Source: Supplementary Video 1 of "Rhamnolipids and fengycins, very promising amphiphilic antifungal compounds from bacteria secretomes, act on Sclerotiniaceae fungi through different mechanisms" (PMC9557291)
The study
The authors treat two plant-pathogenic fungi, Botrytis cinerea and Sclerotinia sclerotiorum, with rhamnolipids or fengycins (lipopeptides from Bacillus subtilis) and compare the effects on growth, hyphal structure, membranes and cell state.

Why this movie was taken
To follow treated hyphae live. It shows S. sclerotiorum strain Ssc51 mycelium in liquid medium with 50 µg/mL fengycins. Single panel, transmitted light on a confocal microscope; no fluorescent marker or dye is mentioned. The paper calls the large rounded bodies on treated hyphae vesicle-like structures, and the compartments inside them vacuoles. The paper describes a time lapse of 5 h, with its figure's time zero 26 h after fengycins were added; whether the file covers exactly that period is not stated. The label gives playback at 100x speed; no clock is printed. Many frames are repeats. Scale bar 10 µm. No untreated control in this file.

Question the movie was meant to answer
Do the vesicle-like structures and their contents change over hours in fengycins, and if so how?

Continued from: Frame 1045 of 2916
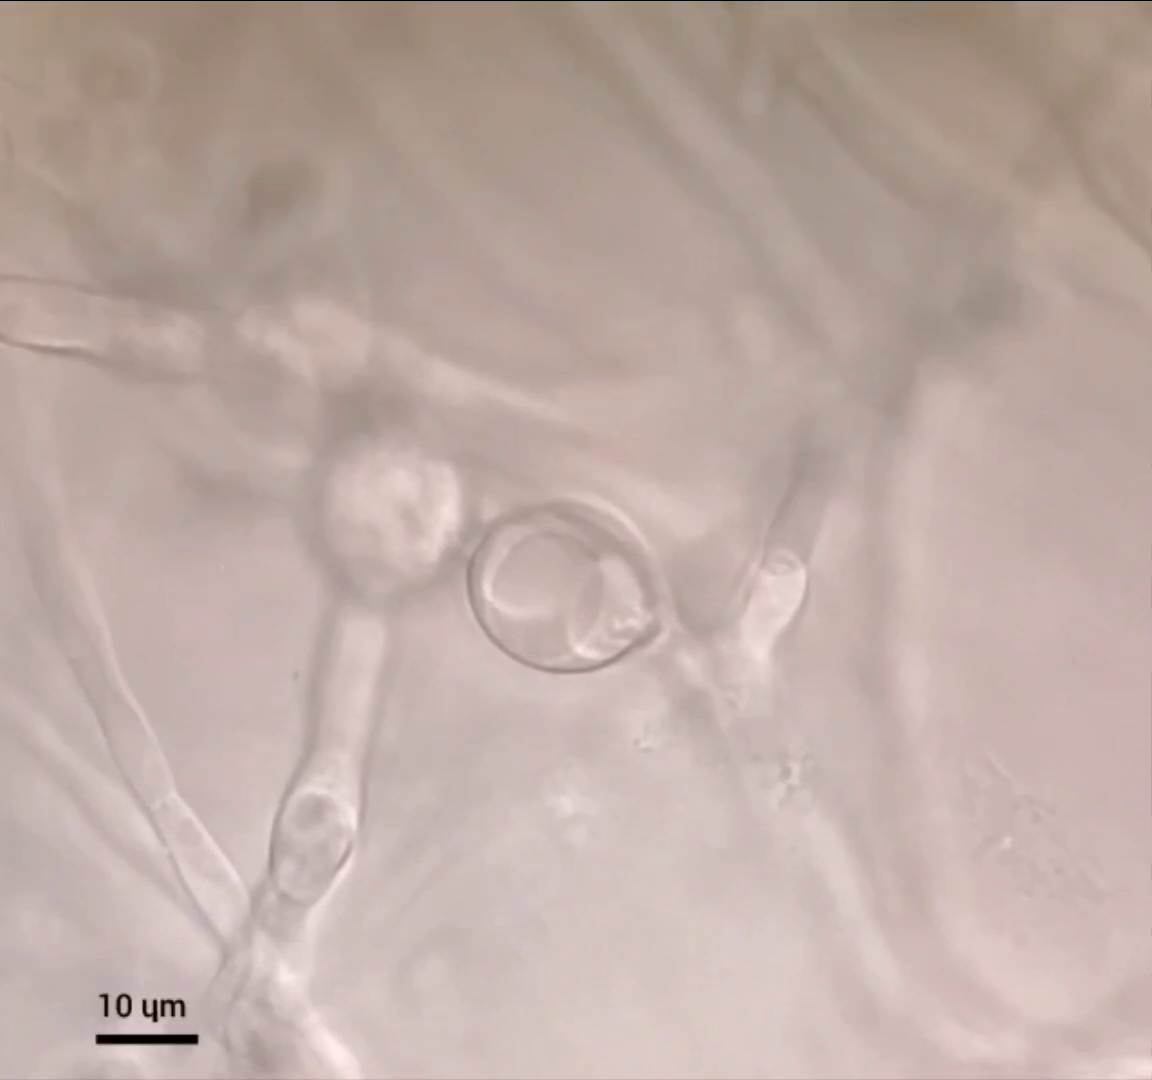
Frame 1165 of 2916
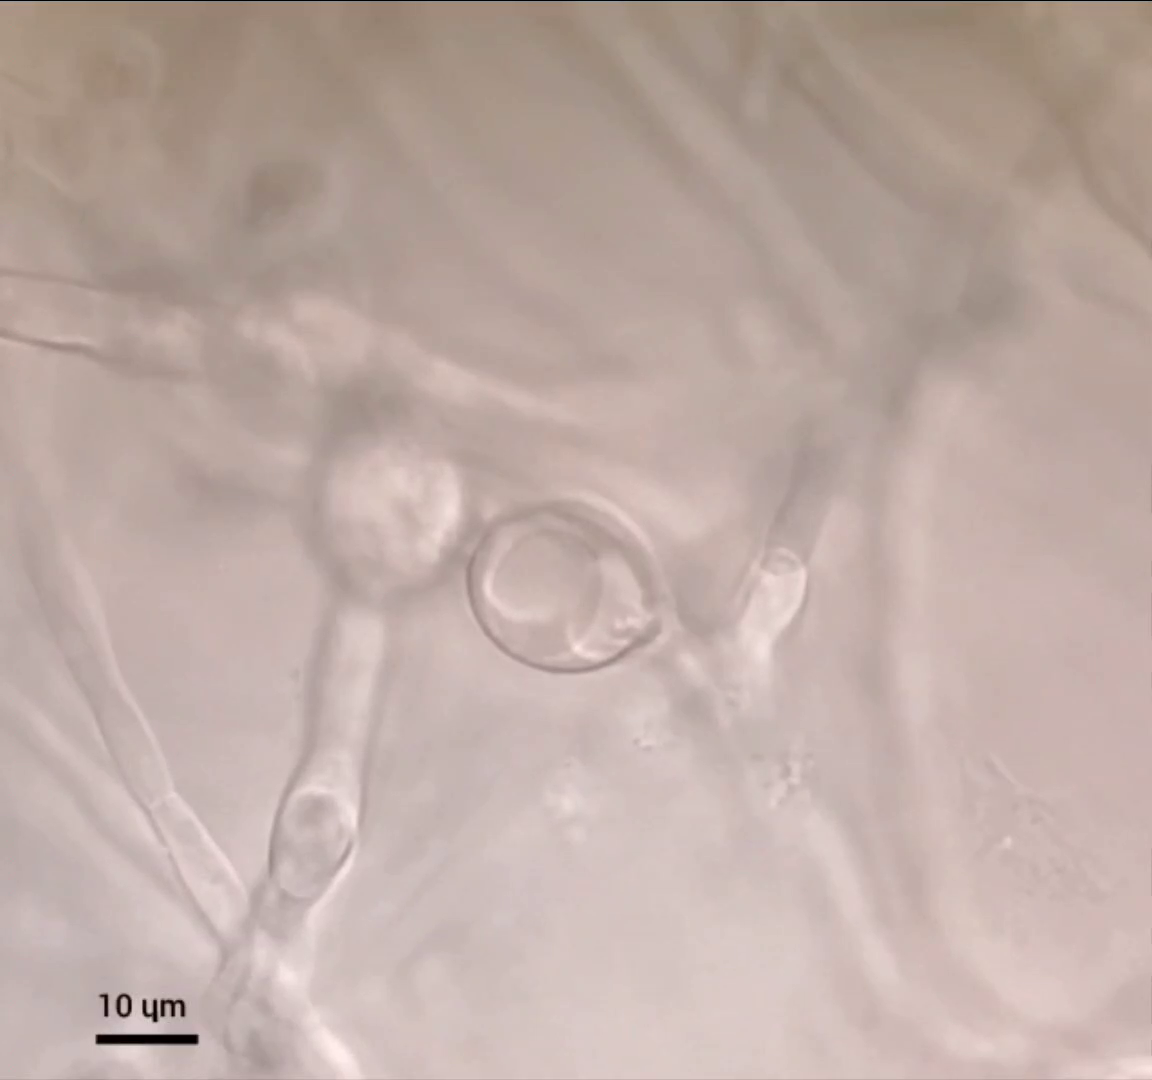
The swollen cells keep their steady state over what is probably several minutes, with no burst, shrinkage or tip growth. The large vesicle-like structure holds its width and taut outline, and its granules stay in the pocket at the pointed end. The broad vacuole and the smaller compartment still overlap in a narrow lens between them. One edge of that lens becomes a little fainter towards the end, but both compartments keep their curved outlines, so they have not merged; a slight tilt could account for the fainter edge.

In the lower hypha, the small rounded body at the upper end of the oval vacuole stays in the same place, as a lasting compartment would, though its identity remains open. The granular body stays packed, and its slight changes in texture show no directed flow that would indicate active transport. Like the cells around it, it gives no visible sign of swelling or leaking.

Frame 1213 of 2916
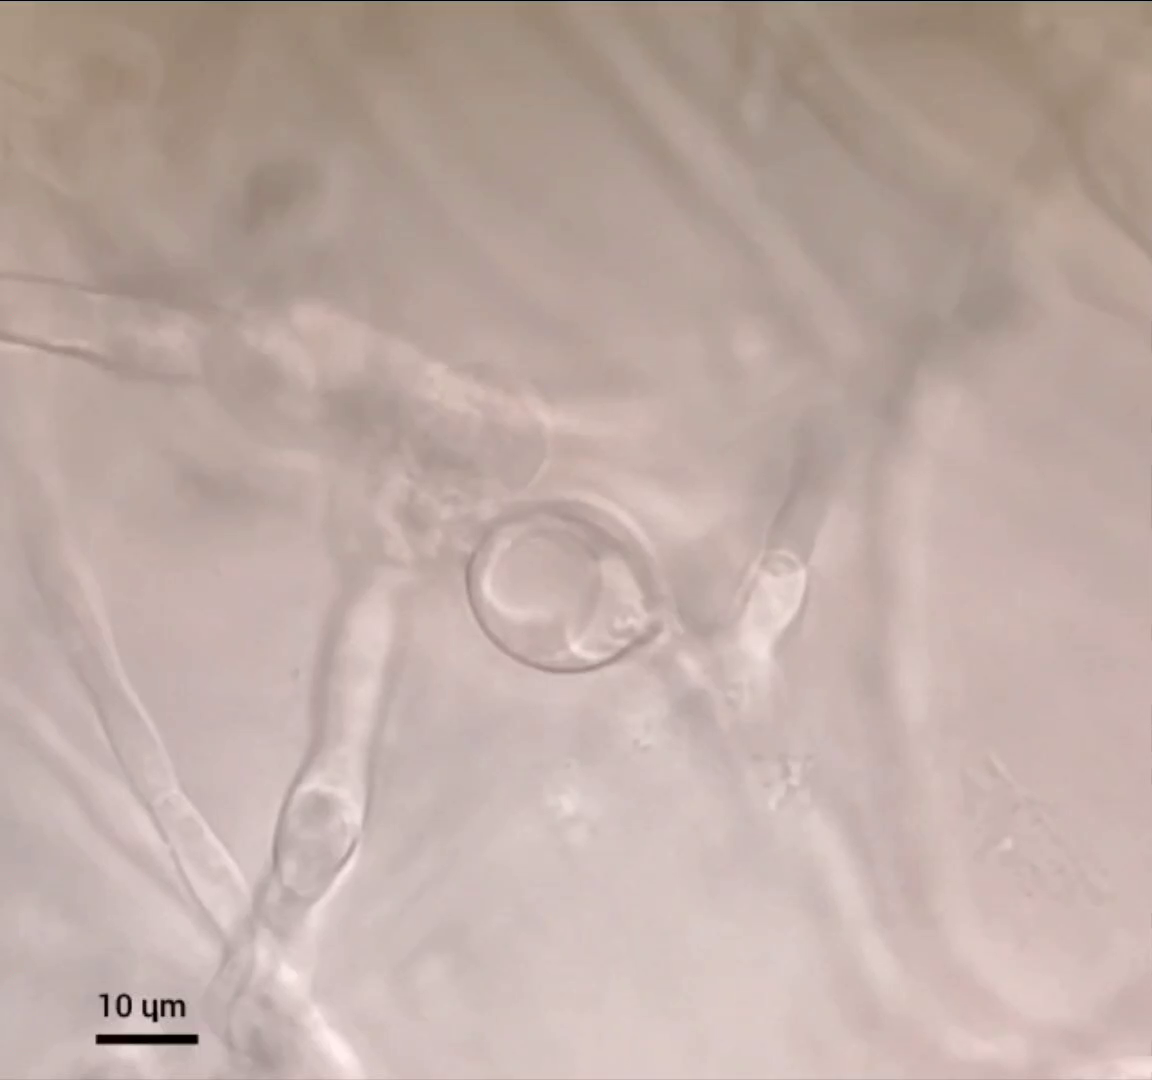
The granular body bursts. It is full and round until probably less than 20 seconds before it is replaced by a faint, collapsed remnant with a few refractile clumps. A thin-edged, rounded mass about 14 µm across appears beyond it in the same step, probably expelled cytoplasm or vacuole held by a membrane or gelled at its surface. Over the next minute or two the mass begins to draw in, to about 13 µm, and the clumps settle, so an abrupt failure passes into a slower collapse of what came out.

Such a rapid discharge suggests that the body was still under turgor, with a semipermeable membrane until shortly before. Its wall, stretched by swelling and perhaps weakened, probably gave way. This makes my "dead cell held in shape by its wall" reading unlikely for this body; its stability hid mounting strain or weakening.

The supporting hypha moves by about 0.2 µm as the body bursts but stays full and keeps its oval vacuole. In another ascomycete, a Woronin body plugs the septal pore within seconds of a neighbouring compartment rupturing (PMC5656841). A septum sealed in this way could have limited the loss, though no plug is visible here. The neighbouring large vesicle-like structure remains intact, so the failure is local. Fengycins remain the probable cause.

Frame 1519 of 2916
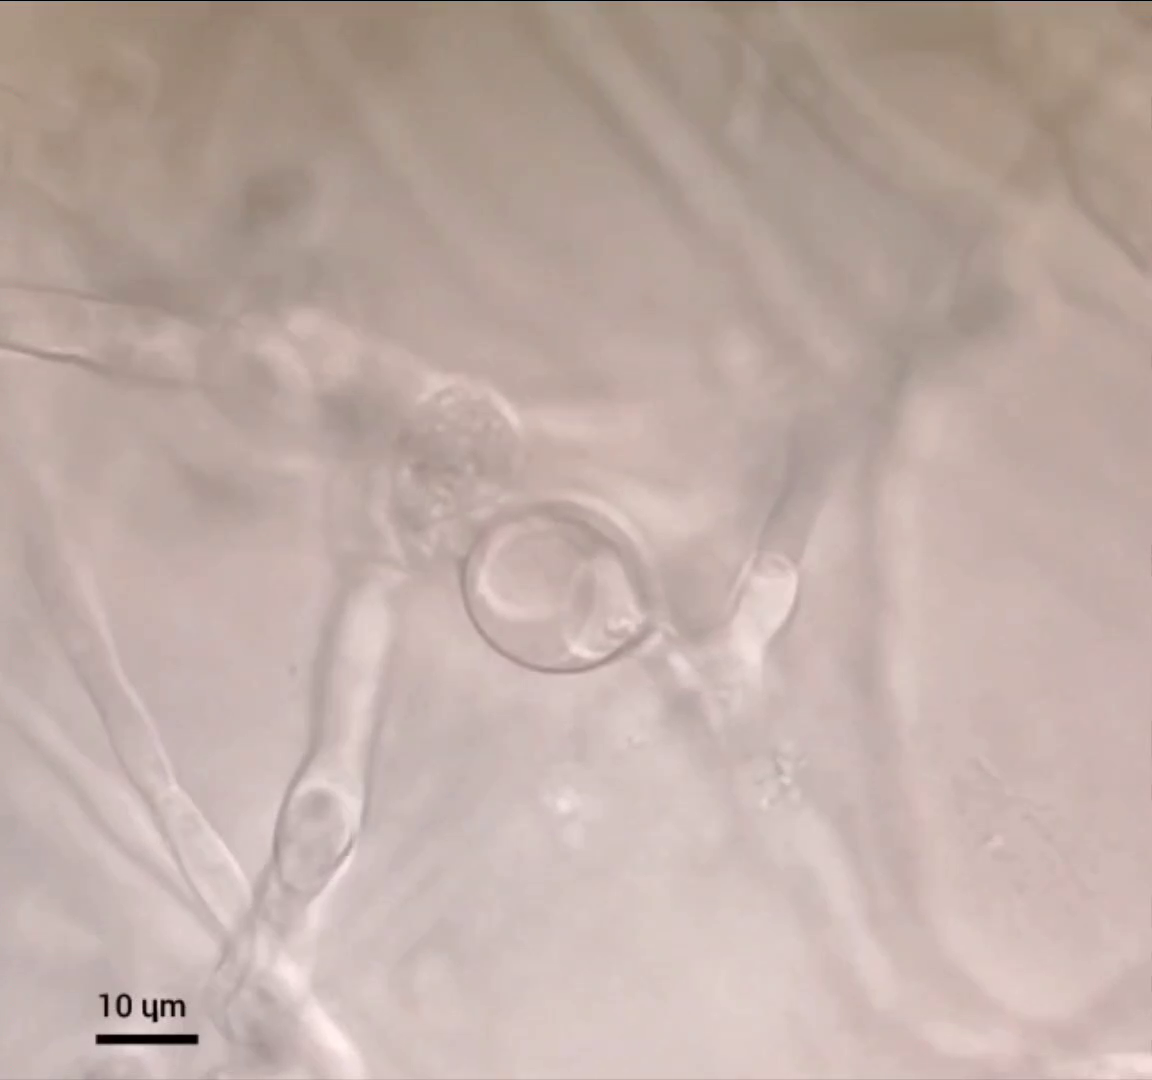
The expelled contents of the burst body go on drawing together over what is probably about a quarter of an hour. The mass shrinks from about 13 to 12 µm, more than the small drift of the mycelium explains, and its faint interior becomes densely granular. Most of this compaction occurs early, then continues slowly. It reads nearer 11 µm at the very end, but the view shifts and refocuses at that moment, so the last step is not clearly shrinkage.

A sealed, living protoplast in dilute medium would tend to take up water and swell, so this shrinkage fits better with leakage through a failed membrane, or with cytoplasm gelling and contracting as its proteins aggregate.

The supporting hypha stays full up to its blunt end beside the remnant, with its oval vacuole in place, strengthening the case for a sealed septum. The large vesicle-like structure keeps its size, granules and inner partition, so its two compartments remain separate and the neighbour's burst has not spread to it.

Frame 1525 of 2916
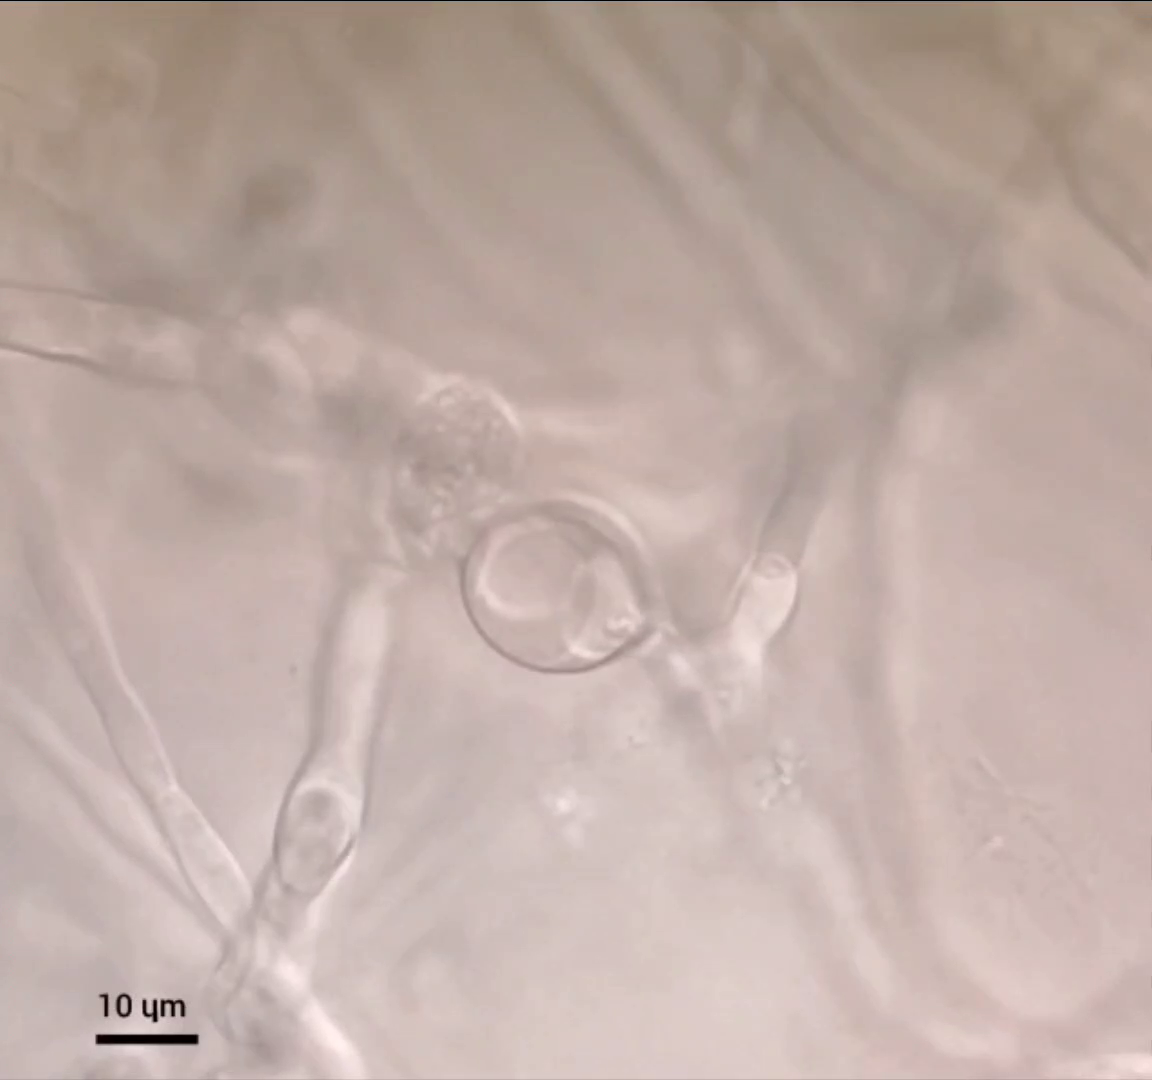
The swollen cells and the spilled contents do not visibly change over this short step, probably about 20 seconds of real time. The expelled mass keeps its 11 µm width and granular texture, which fits the slow late phase of compaction, and it neither disperses nor swells again. That cohesion still favours gelled or aggregated cytoplasm over a fluid droplet, although a remaining membrane could also hold it together.

The large vesicle-like structure beside it keeps its taut outline, partition and clustered granules, so the neighbour's burst has not triggered a visible rapid failure here. The granular body also looked stable before it burst, however, so this calm says little about how close the structure is to its limit. The lower hypha stays full around its oval vacuole, and the rounded inclusion in the short hypha stays in place. Slight differences in shading inside both are no larger than focus changes would produce.

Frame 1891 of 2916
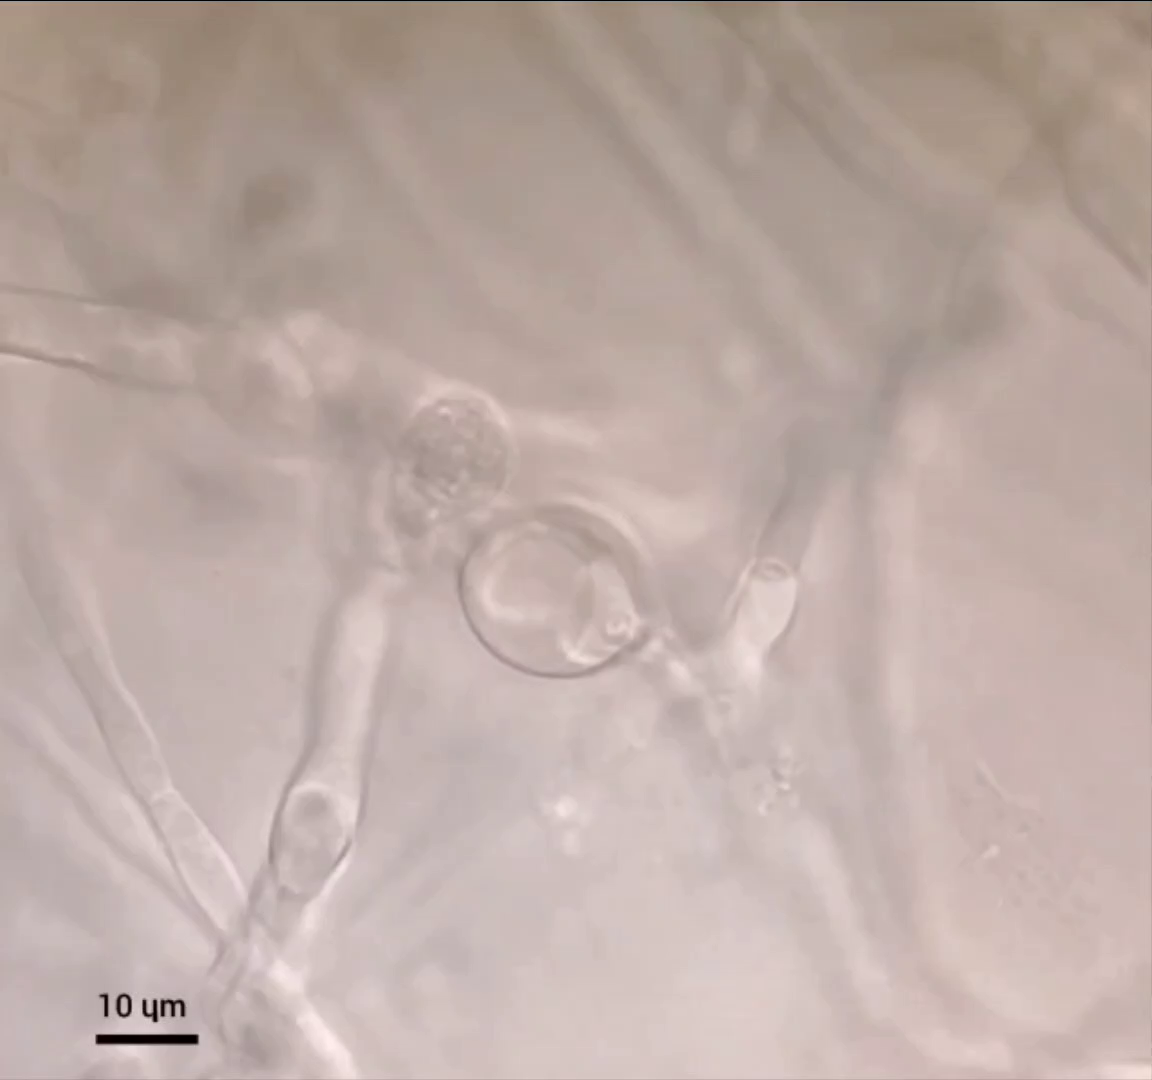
The expelled cytoplasm keeps compacting slowly over what is probably about 20 minutes. The mass ends slightly narrower, roughly 10–11 µm across, with a rounder, better-defined edge and a finely granular interior. The change is gradual, with no swelling or dispersal. A weak gel that continues to contract as its proteins aggregate would behave this way. A surviving membrane could also round it up, but the lack of swelling argues against a sealed protoplast taking up water. A focus change probably contributes to the crisper edge.

The large vesicle-like structure still holds its size and taut outline, so it has outlasted its neighbour's burst without visible loss of turgor. Its broad vacuole persists, and the granules in the pointed pocket now read as one small rounded body. They could have clumped or been enclosed in a small vacuole, but the partition and pointed end also soften, so a focal shift explains this equally well. The supporting hypha stays full around its vacuole, as expected if a septum seals it from the remnant.

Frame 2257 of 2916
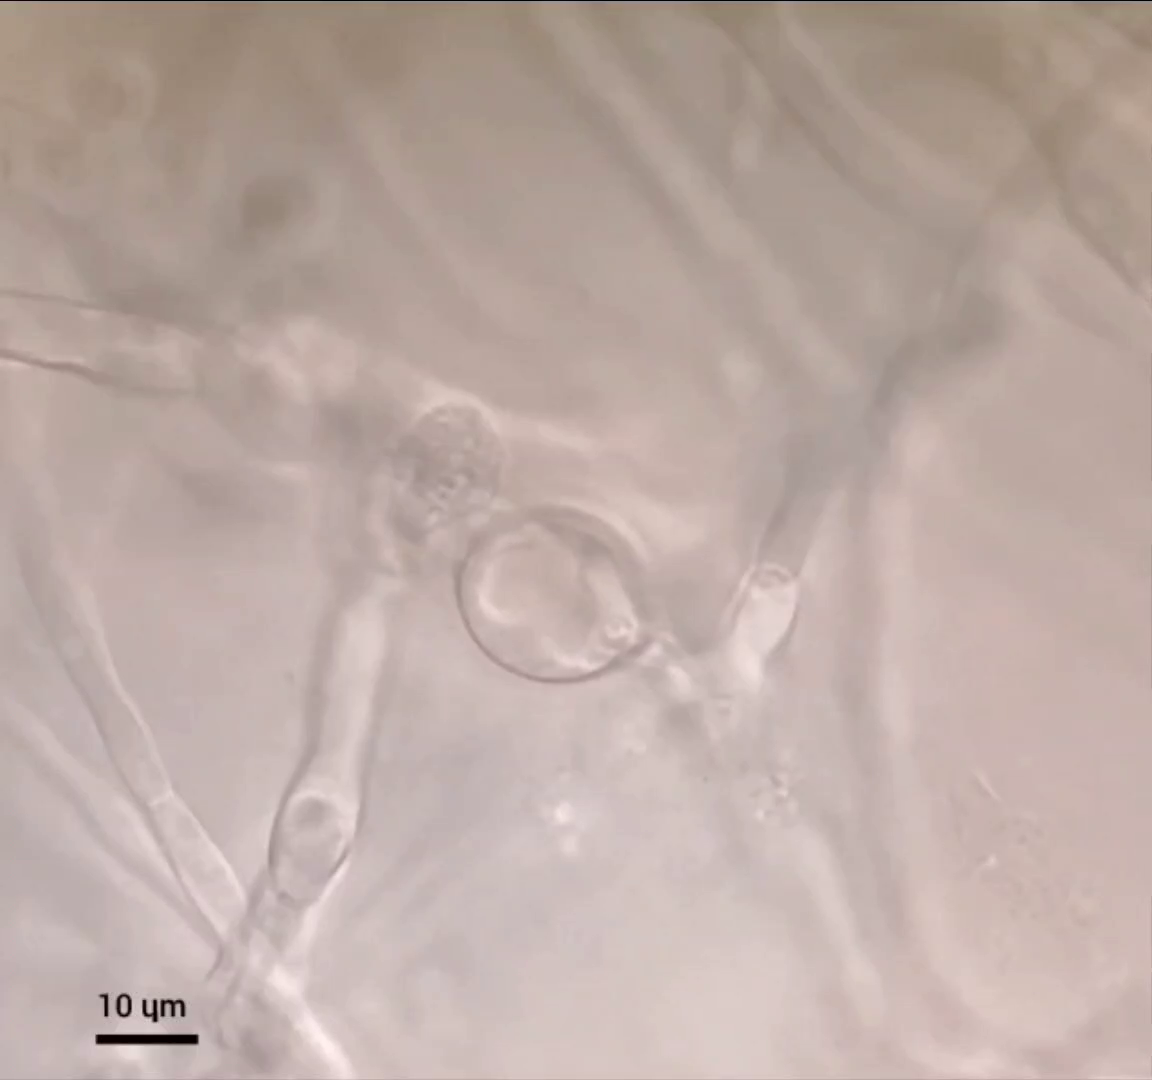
The two compartments inside the large vesicle-like structure begin to merge at the very end of this interval. For probably 20 minutes the narrow lens where the broad vacuole meets the smaller compartment persists; then, within probably half a minute, its curved edges open and the two clear spaces run together, leaving a strip beside the granules. The outer wall, the granules and the neighbouring hyphae stay in place and nearly as sharp, so a focus shift does not explain it well. The likeliest event is fusion of two vacuoles, though loss of a thin layer of cytoplasm or rupture of one vacuolar membrane could look similar.

The structure keeps its taut outline and about the same size throughout, so its wall continues to bear the load without visible leakage. The rearrangement is therefore internal, and does not coincide with a loss of turgor.

The expelled mass remains coherent and granular, about 10 µm across, and any further compaction is slow. The supporting hypha stays full around its oval vacuole, and no tip advances, so the burst remains confined to the one body.

